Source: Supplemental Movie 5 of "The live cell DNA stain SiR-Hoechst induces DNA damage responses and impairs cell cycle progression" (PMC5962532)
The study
The authors film cultured human cells with or without SiR-Hoechst and ask whether the dye affects cell cycle progression. They use two lines, non-transformed hTert-RPE1 and transformed U2OS, both expressing Cyclin B1-EYFP from its endogenous locus.

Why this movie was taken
It is the vehicle control for the U2OS experiment. Asynchronous U2OS cells received DMSO, without SiR-Hoechst, for 2 h before imaging and throughout it; all U2OS cells also received 10 µM Verapamil, an efflux pump inhibitor. Single panel, green only: EYFP fluorescence, reporting the amount and location of Cyclin B1. There is no DNA channel. Confocal microscope, 20x 0.75 NA air objective, frames approximately 8 min apart. The experiment was imaged for about 18 h; this file has 62 frames, so it probably covers only part of that, and its starting point is not stated. No clock is printed. Scale bar 50 µm.

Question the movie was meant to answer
How do the level and location of Cyclin B1 change over time in individual U2OS cells without the dye, and how does this relate to cell division?

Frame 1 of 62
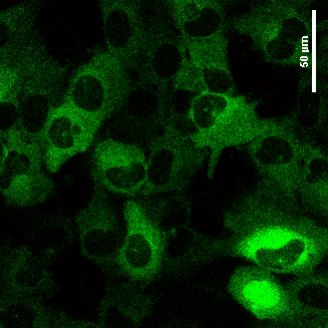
These U2OS cells are cycling out of step, and Cyclin B1-EYFP marks how far each has progressed. Cyclin B1 is the activating partner of Cdk1. In human cells it is known to build up through S and G2, held in the cytoplasm because nuclear export outpaces import. When Cdk1 switches on in prophase, the complex moves rapidly into the nucleus, shortly before the envelope breaks down. The APC/C then drives its destruction from metaphase, permitting anaphase and exit. Because the tag is on the endogenous gene, brightness should follow the cell's own supply; this DMSO control tests whether that cycle runs normally without the dye.

The frame already shows the expected spread. Many cells hold little Cyclin B1, probably in G1 or S, while others have moderately filled cytoplasm around dark nuclei, suggesting later S or G2. One very bright cell still excludes it from an indented nucleus, so it is probably in late G2. Its neighbour has concentrated Cyclin B1 in a compact central region brighter than its cytoplasm, which fits prophase import; without a DNA channel, envelope integrity is uncertain. Small bright points over several nuclei could be centrosomes, where Cyclin B1 is known to gather, or cytoplasm in nuclear folds.

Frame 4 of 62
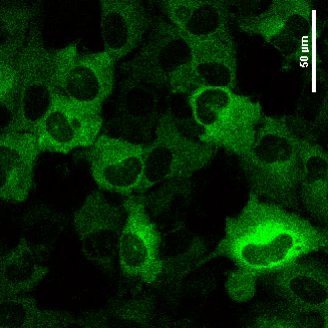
The cell with nuclear Cyclin B1 has gone through most of mitosis in about 24 min, which supports the earlier prophase call. Within roughly 8 min Cyclin B1 filled the whole shrinking cell evenly, as expected once the nuclear envelope breaks down and lets the pool mix. The cell then rounded fully, still very bright, probably in prometaphase or metaphase; rounding also concentrates the signal. Over the last 8 min it lost most of its Cyclin B1 while staying round. A fall this steep fits APC/C-driven proteolysis once the spindle checkpoint is satisfied, lowering Cdk1 activity for exit. A focus shift could contribute to the dimming, and neither chromosome separation nor cleavage is visible yet.

The neighbour with the indented nucleus still excludes Cyclin B1 and keeps its perinuclear pool while spreading more broadly, so it has not entered mitosis: high Cyclin B1 alone is not enough without Cdk1 activation. The other cells show no clear cell cycle transition.

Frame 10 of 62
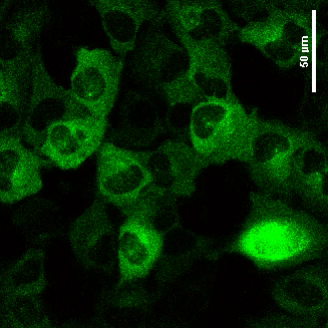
The bright neighbour has now committed to mitosis, and the switch was abrupt. For about 40 min its Cyclin B1 stayed outside the indented nucleus. Over the last part of that wait the cell drew in its margins and the pool beside the indentation became more concentrated, probably early rounding. Then, within one interval of about 8 min, Cyclin B1 flooded the nuclear region and the nuclear outline vanished. This fits Cdk1 activation with its positive feedback, which drives rapid import. The frames cannot separate import from envelope breakdown, though the dimmer outer cytoplasm suggests the pool has not evened out.

The round cell that was losing Cyclin B1 fell almost to background about 8 min after the previous note, which supports proteolysis, although it may also have left the focal plane; no daughters can be identified.

Several other cells keep Cyclin B1 cytoplasmic, with persistent bright points over or beside nuclei. That favours centrosomes, though folds remain possible.

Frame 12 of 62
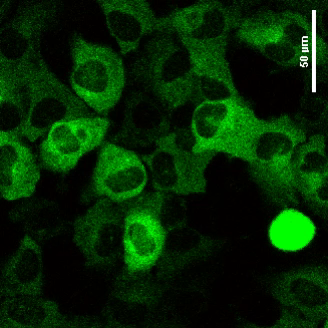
The committed cell has rounded up completely within about 16 min of Cyclin B1 flooding its nuclear region, repeating the sequence seen in the first mitotic cell. It first drew in its tapered end, leaving a thin, dim margin along one side, and then became a sharp-edged ball about 27 µm across. In other animal cells, Cdk1 drives this rounding by loosening focal adhesions, partly by marking the integrin activator kindlin for degradation (PMC9106588), and, through Ect2 and RhoA, by stiffening the actomyosin cortex, which makes room for the spindle. The cell is probably in prometaphase or metaphase. Cyclin B1 remains very high, so there is no sign yet of bulk APC/C-driven destruction. Compaction adds to the brightness, and saturation hides both modest loss and internal distribution. The dim outer cytoplasm noted at frame 10 may have been partly a thin margin rather than an unmixed pool.

The other cells still exclude Cyclin B1 from their nuclei. Several brighten together in the latest frame, more consistent with a focus change than synthesis.

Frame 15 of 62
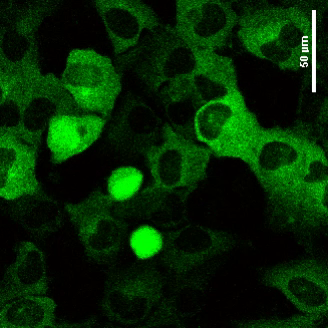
Three more U2OS cells have switched into mitosis, each at its own moment. In two neighbours, Cyclin B1 invaded the nucleus and the cells contracted into bright balls within about 16 min, repeating the Cdk1-linked sequence. The third kept Cyclin B1 out of its main nucleus until the last 8 min. That region is now brighter than the cytoplasm, which simple mixing after envelope breakdown would not produce, so this cell supports active import. A small adjoining compartment stayed dark. It is probably a micronucleus, a structure whose envelope often fails in other cells (PMC8605325), though a vacuole is possible. The cell above it shows weaker nuclear contrast and may be approaching entry.

The earlier round cell stayed saturated for about 16 min, then vanished within one interval. APC/C-driven destruction is the likelier reading: in dye-treated U2OS cells from the same study, where DNA is visible, saturated Cyclin B1 falls to near background within one such interval as the chromosomes separate. Saturation would hide its start. No dim body or daughters can be made out in this cell, so movement out of the focal plane is not excluded.

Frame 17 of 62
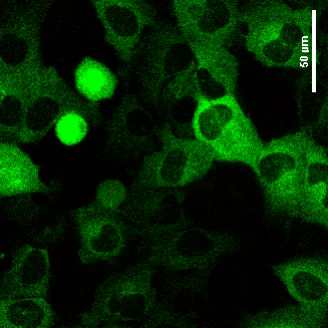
The upper cell flagged as approaching entry now gives the clearest evidence of active Cyclin B1 import. Within about 8 min, its nucleus went from slightly dimmer than the cytoplasm to saturated, with a sharp border and a depleted cytoplasm around it. A compartment filled against its surroundings implies a still largely intact envelope. About 8 min later the border blurred, the outer cytoplasm brightened and the cell contracted, probably as envelope breakdown released the pool, though greater thickness also brightens a rounding cell. The left-edge cell has just lost its nuclear exclusion, so it is entering too.

The micronucleus-bearing cell has rounded, still with a faint dark patch at one side.

At the other end of mitosis, one bright round cell lost most of its Cyclin B1 within about 8 min yet remains as a dim sphere, about 24 min after its nucleus flooded. Interphase neighbours did not fade with it, so this is APC/C-driven destruction rather than cell loss or a focus shift. The other bright sphere disappeared outright in the same interval; the same destruction would explain it, but no dim body or daughters can be made out, so its fate is less certain.

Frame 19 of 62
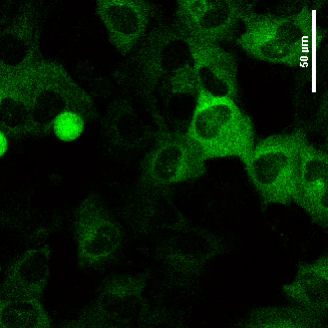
The upper cell has probably just divided, about 24 min after Cyclin B1 filled its nucleus. It was still saturated and not fully round 8 min ago; in its place lie two very faint, touching round bodies, the arrangement expected of daughters late in anaphase or in cytokinesis. Their Cyclin B1 is barely above background, so the APC/C appears to have destroyed nearly all of it in one interval. In human cells destruction is known to continue through anaphase (PMC6706241). Without a DNA channel, chromosome separation itself is not seen.

The left-edge cell has finished entering mitosis. Within about 8 min of losing nuclear exclusion, it went from spread to a compact, very bright ball, the fastest rounding seen so far, and only its edge now remains in view.

The micronucleus-bearing cell may be beginning to destroy its Cyclin B1, about half an hour after import. It stayed saturated for the first 8 min, then dimmed while remaining a sharp sphere. Interphase cells faded by a similar fraction, so focus could account for this drop, although saturation may hide a larger one.

The earlier dim sphere has also disappeared, without recognisable daughters. The bright cell with the indented nucleus near the middle still excludes Cyclin B1, probably waiting in G2.

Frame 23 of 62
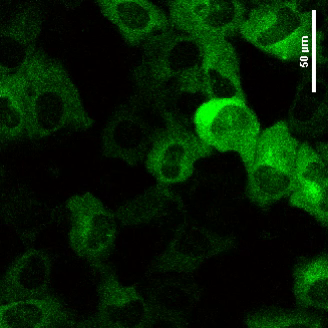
The bright cell near the middle is still in G2 by its nuclear exclusion, but it now looks close to mitotic entry. Over about 32 min it drew in its broad margin and became rounder, while Cyclin B1 concentrated into a saturated cap on one side of the nucleus. The second mitotic cell did much the same before its nuclear flood, so this is probably early rounding: thickening cytoplasm piles up the pool beside a displaced nucleus. Nuclear signal has risen slightly, but the border remains clear, and light from cytoplasm above or below could explain it. Import has not visibly switched on.

The micronucleus-bearing sphere lost nearly all its Cyclin B1 within the first 8 min, about 40 min after import, leaving at most a small faint body where it had been. APC/C-driven destruction fits, since the field brightened in that interval rather than fading, but no pair of daughters is seen. The left-edge ball disappeared then too; with only its edge in view, it may simply have left the field.

Other cells look somewhat brighter. Cyclin B1 accumulation may contribute, but the fading at frame 19 makes focus recovery likely too.

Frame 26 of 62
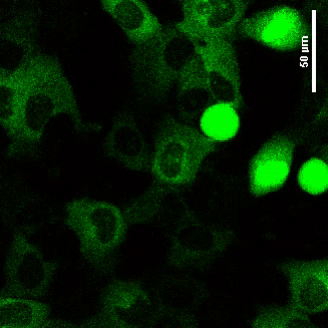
Four U2OS cells entered mitosis within about 24 min. The middle cell did so as its early rounding had suggested: Cyclin B1 spread across its nuclear region in the first 8 min, then the cell withdrew its flat apron and became a tight ball. The right-edge cell followed the same course.

The cell between them and the one at upper right show import as a progression. Each went from nuclear exclusion to nearly even signal, then within another 8 min to a saturated nuclear region against dimmer cytoplasm. Mixing alone could not create that late excess, so the even stage was probably import catching up with export rather than envelope breakdown. Both cells pulled in their margins meanwhile, fitting work in other human cells where rising Cdk1 activity triggers import and rounding together.

Three of the four are neighbours, so shared ancestry is possible, but chance would also do. None has visibly begun destroying Cyclin B1, though saturation could hide modest loss.

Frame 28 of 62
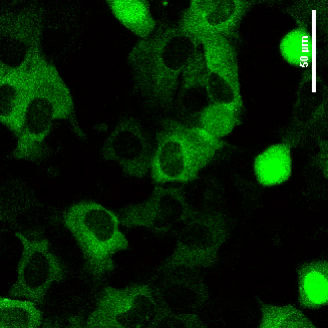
The middle cell now gives the best evidence so far for APC/C-driven Cyclin B1 destruction. It stayed saturated for 8 min, then within the next 8 min fell to about the level of interphase cytoplasm while remaining a visible round body. Focus alone explains this poorly, since flat neighbours brightened slightly and other rounded mitotic cells stayed very bright. The drop came about 32 min after nuclear flooding, close to the micronucleus-bearing cell's timing, and fits a satisfied spindle checkpoint, although no cleavage is visible. The right-edge ball vanished simultaneously, so degradation and loss from view remain possible.

Two more cells are switching on import. At lower right, Cyclin B1 went from weak exclusion to a saturated nucleus within a retracting cell. At the top, a clearly dark nucleus became almost indistinguishable from the cytoplasm.

The two cells with nuclear Cyclin B1 at frame 26 lost that compartment within 8 min, probably through envelope breakdown. The upper-right cell is now round; its counterpart is still angular.

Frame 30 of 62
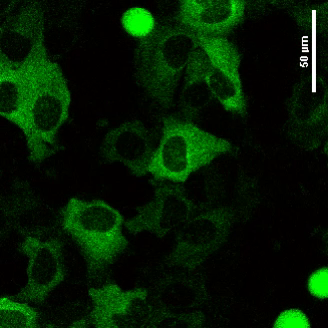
Three U2OS cells have gone from import to full rounding while three others have lost their Cyclin B1. The lower-right cell turned from a saturated nucleus into a compact ball within 8 min. Its neighbour below filled a nuclear compartment against dimmer cytoplasm, then rounded 8 min later, again showing active import ahead of rounding. The top cell contracted to a saturated oval and then a sphere, its peak nuclear stage either missed between frames or hidden by saturation.

The middle cell's dim sphere, the upper-right ball and the angular cell all vanished in the first 8 min. The last two had saturated nuclei only about 24 min earlier, the same delay as the cell that left two faint bodies at frame 19. That shared timing makes APC/C-driven destruction the likelier cause, with saturation hiding its start, although the angular cell was never seen fully round. It left only a very faint patch, and no daughters can be made out for any of the three. Neighbouring interphase cells still exclude Cyclin B1 and changed little.

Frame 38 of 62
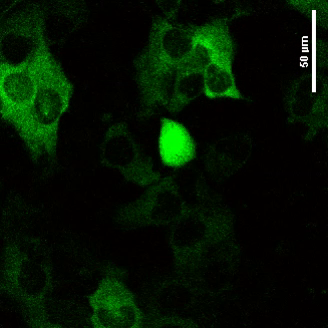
The middle cell with the oval nucleus has just entered mitosis, giving clear evidence that Cyclin B1 is actively imported. For about 40 min it kept Cyclin B1 out of its nucleus while its tapered margin withdrew and a bright pool gathered beside the nucleus. Within the next 16 min, Cyclin B1 saturated the nucleus and the cytoplasm dimmed, as expected when Cdk1 activation tips transport toward import. About 8 min later the nuclear border was gone and the contracting cell was bright throughout, probably after envelope breakdown. A cell in the lower-left corner also filled and rounded before leaving view.

Earlier in this interval, the two lower-right balls both destroyed their Cyclin B1, about 24 min after their nuclei had filled. One dimmed sharply while still round, as its saturated neighbour did not. Within the next 8 min that neighbour's ball gave way to two faint round bodies side by side, probably its daughters. The earlier top ball fell to a single dim body at the same time.

The lower-left cell and a second top cell imported Cyclin B1, contracted and lost it about 24-32 min later. Neither was clearly caught dimming, but the top cell left a dim remnant, so APC/C-driven destruction fits.

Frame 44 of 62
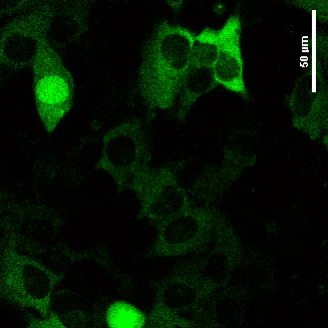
Cyclin B1's entry and destruction bracket one short mitosis in the middle cell. It rounded within the first 8-16 min, dropping out of saturation as it became a smaller, sharp sphere, then fell to background 8 min later. Interphase neighbours changed little during the final loss and a neighbouring mitotic ball stayed saturated, so APC/C-driven proteolysis fits better than a focus shift. The loss came about 24-32 min after nuclear import peaked, here without identifiable daughters.

The paired cells at left, in contact and similarly bright, switched about 40 min apart, so Cdk1 activation appears to be decided within each cell. The first filled its nucleus and rounded within 16 min, then disappeared while drifting out of view, leaving its exit unproven. The second kept excluding Cyclin B1 while its pool gathered beside the nucleus. Exclusion then weakened, and within 8 min the nucleus became brighter than the depleted cytoplasm, which needs active import.

The bottom cell, with the indented nucleus, also lost exclusion and rounded. The bright cell at upper right still excludes Cyclin B1 as its cytoplasm brightens, probably in late G2, although focus recovery may contribute.

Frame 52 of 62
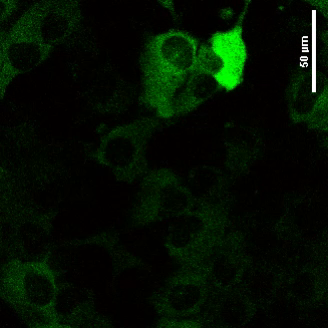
The late G2 cell at upper right has now switched on mitotic entry, which supports the earlier call. For nearly an hour it kept excluding Cyclin B1 from its nucleus while its cytoplasm brightened to saturation and its margins drew in, probably through continued accumulation combined with early contraction. Then, within about 8 min, Cyclin B1 flooded the nuclear region and the outline vanished, leaving a thin tail still attached. Saturation prevents separating import from envelope breakdown. Its paler neighbour still excludes Cyclin B1, so contact does not synchronise the switch.

The left cell ran the whole course meanwhile. Its filled nucleus blurred as the cell contracted, probably at envelope breakdown, and it became a compact ball. It then fell to a barely visible haze within 8 min, about 32 min after its nuclear peak. Flat neighbours brightened as it faded, so overall dimming cannot explain the loss; APC/C-driven destruction fits, though a changed focal plane or detachment could contribute. The bottom ball also vanished. Neither left recognisable daughters.

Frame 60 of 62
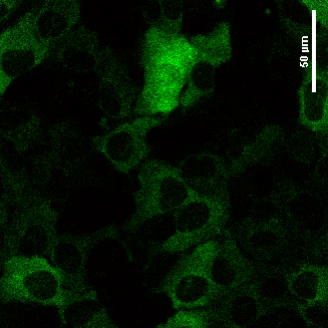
The upper-right cell ran from Cyclin B1 flooding to near-complete loss in about 40 min. It retracted its tail and became a saturated ball within about 16 min, held that for another 8 min, then dimmed while still a sharp sphere and fell to a faint patch over the next 8 min. Because adjacent interphase cells did not fade as it dimmed, APC/C-driven proteolysis fits that first drop, about 32 min after flooding as in earlier cells. The faint remnant suggests the final loss was also destruction, although a focus shift could contribute, and no daughters are identifiable.

Its paler neighbour is now switching on import, roughly an hour later. Its cytoplasm brightened by about half over the preceding 40 min, more than the interphase cells nearby, while a bright point over the nucleus, probably a centrosome, recurred. Then, within the last 8-16 min, nuclear exclusion weakened until Cyclin B1 was nearly even. A faint nuclear outline remains, which favours import catching up with export over envelope breakdown.

Many other cells brighten yet still exclude Cyclin B1, so accumulation is plausible alongside a focus change.

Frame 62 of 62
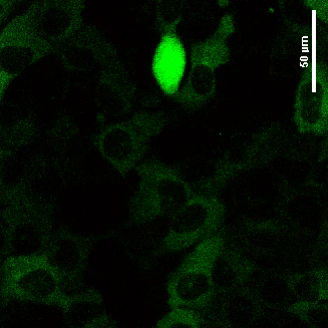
The paler neighbour has completed the import switch and entered mitosis, confirming that the even signal at frame 60 was import catching up with export. Within about 8 min, Cyclin B1 concentrated in a sharply bordered, saturated nucleus while the surrounding cytoplasm dimmed. That requires transport against the gradient through a still largely intact envelope, as expected when Cdk1 activation favours import. About 8 min later the nuclear compartment was gone and the cell had pulled in its margins to form a bright, tapered body longer than the nucleus had been, probably after envelope breakdown and partway through rounding. The movie ends before any Cyclin B1 destruction in this cell.

Interphase neighbours still exclude Cyclin B1 and have dimmed together, so focus probably contributed to their earlier brightening.

Without the dye, these cells repeatedly import Cyclin B1, round up and, where loss was clearly caught, destroy it about half an hour later. Division is suggested directly in two cells, which gave way to pairs of faint round bodies at frames 19 and 32; for the others it remains inferred.

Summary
These U2OS cells carry Cyclin B1 through a repeated switch: cytoplasmic retention, nuclear import, then destruction. Over about 8 h (62 frames), some 22 cells entered mitosis at different times, with one more already importing at the start. Before entry, cells excluded Cyclin B1 from their nuclei, as expected when export outpaces import, and some brightened over an hour or so. Exclusion then collapsed within about 8-16 min. Several nuclei became brighter than depleted cytoplasm, for example at about 120, 200, 288 and 480 min, which requires active import, known from other work to accompany Cdk1 activation. The nuclear compartment usually vanished within another 8 min, probably at envelope breakdown, as cells drew in their margins and rounded.

Where loss was caught, Cyclin B1 fell steeply in still-round cells about 24-32 min after import, at about 128, 216, 240 and 440 min. Steady neighbours favour APC/C-driven destruction over a focus shift. Two balls gave way to pairs of very faint round bodies, at about 144 and 248 min, probably daughters. Interphase cells meanwhile kept Cyclin B1 cytoplasmic throughout.

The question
The movie answers most of the question. It shows location clearly: Cyclin B1 stays cytoplasmic in interphase, fills the nucleus abruptly, then spreads through the rounding cell (frames 15-17, 24-28, 36-38 and 60-62). Level is less certain. Rise before entry is plausible in two upper-right neighbours (frames 44-52 and 55-60), but focus changes and thickening contribute, and saturation hides the peak. Loss while still round is best seen at frames 16-17, 27-28, 30-31 and 55-56. The link to division rests on the paired bodies at frames 19 and 32; most balls fell to a single faint body or nothing visible, and chromosomes cannot be seen here. In the study's dye-treated U2OS movie, where DNA is visible, saturated Cyclin B1 falls to near background within one frame as chromosomes separate, so sudden disappearance is what normal mitotic exit looks like at this frame rate. On its own, this control sets a baseline and cannot show whether SiR-Hoechst matters.

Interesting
First, at frame 15 one cell filled its main nucleus with Cyclin B1 while a small adjoining compartment stayed dark. It could be an import-defective micronucleus whose chromatin meets Cyclin B1-Cdk1 late. Micronuclei often lose membrane integrity in other cells (PMC8605325). I am moderately sure; a vacuole is possible. A DNA marker with lamin B1 and an NLS reporter would test this.

Second, several cells drew in their margins and gathered Cyclin B1 beside the nucleus before import was visible (frames 4-10, 19-23 and 30-38). In other work, including U2OS cells, adhesions are lost during G2, hours before mitosis, and this needs Cyclin B1 and inhibitory phosphorylation of Cdk1 rather than its activation (PMC6122981). The retraction here could be the late end of that process or an early effect of Cdk1 activation. I am fairly sure of the order, less of the cause. Paxillin imaging with a Cdk1 activity sensor, plus Wee1 or Cdk inhibition, would separate them.

Third, there was no obvious common brightness at which cells entered. Bright cytoplasm just before import varied about twofold between cells, and two similar neighbours in contact switched about 40 min apart. The brightest cell of frame 1 did enter before its moderately bright neighbours, so level may still favour earlier entry. Cdk1 activation, through Wee1 and Cdc25, may set timing as much as supply. Confidence is low to moderate, because thickness, focus and saturation distort levels. Unsaturated z-stacks with Wee1 inhibition would test it.

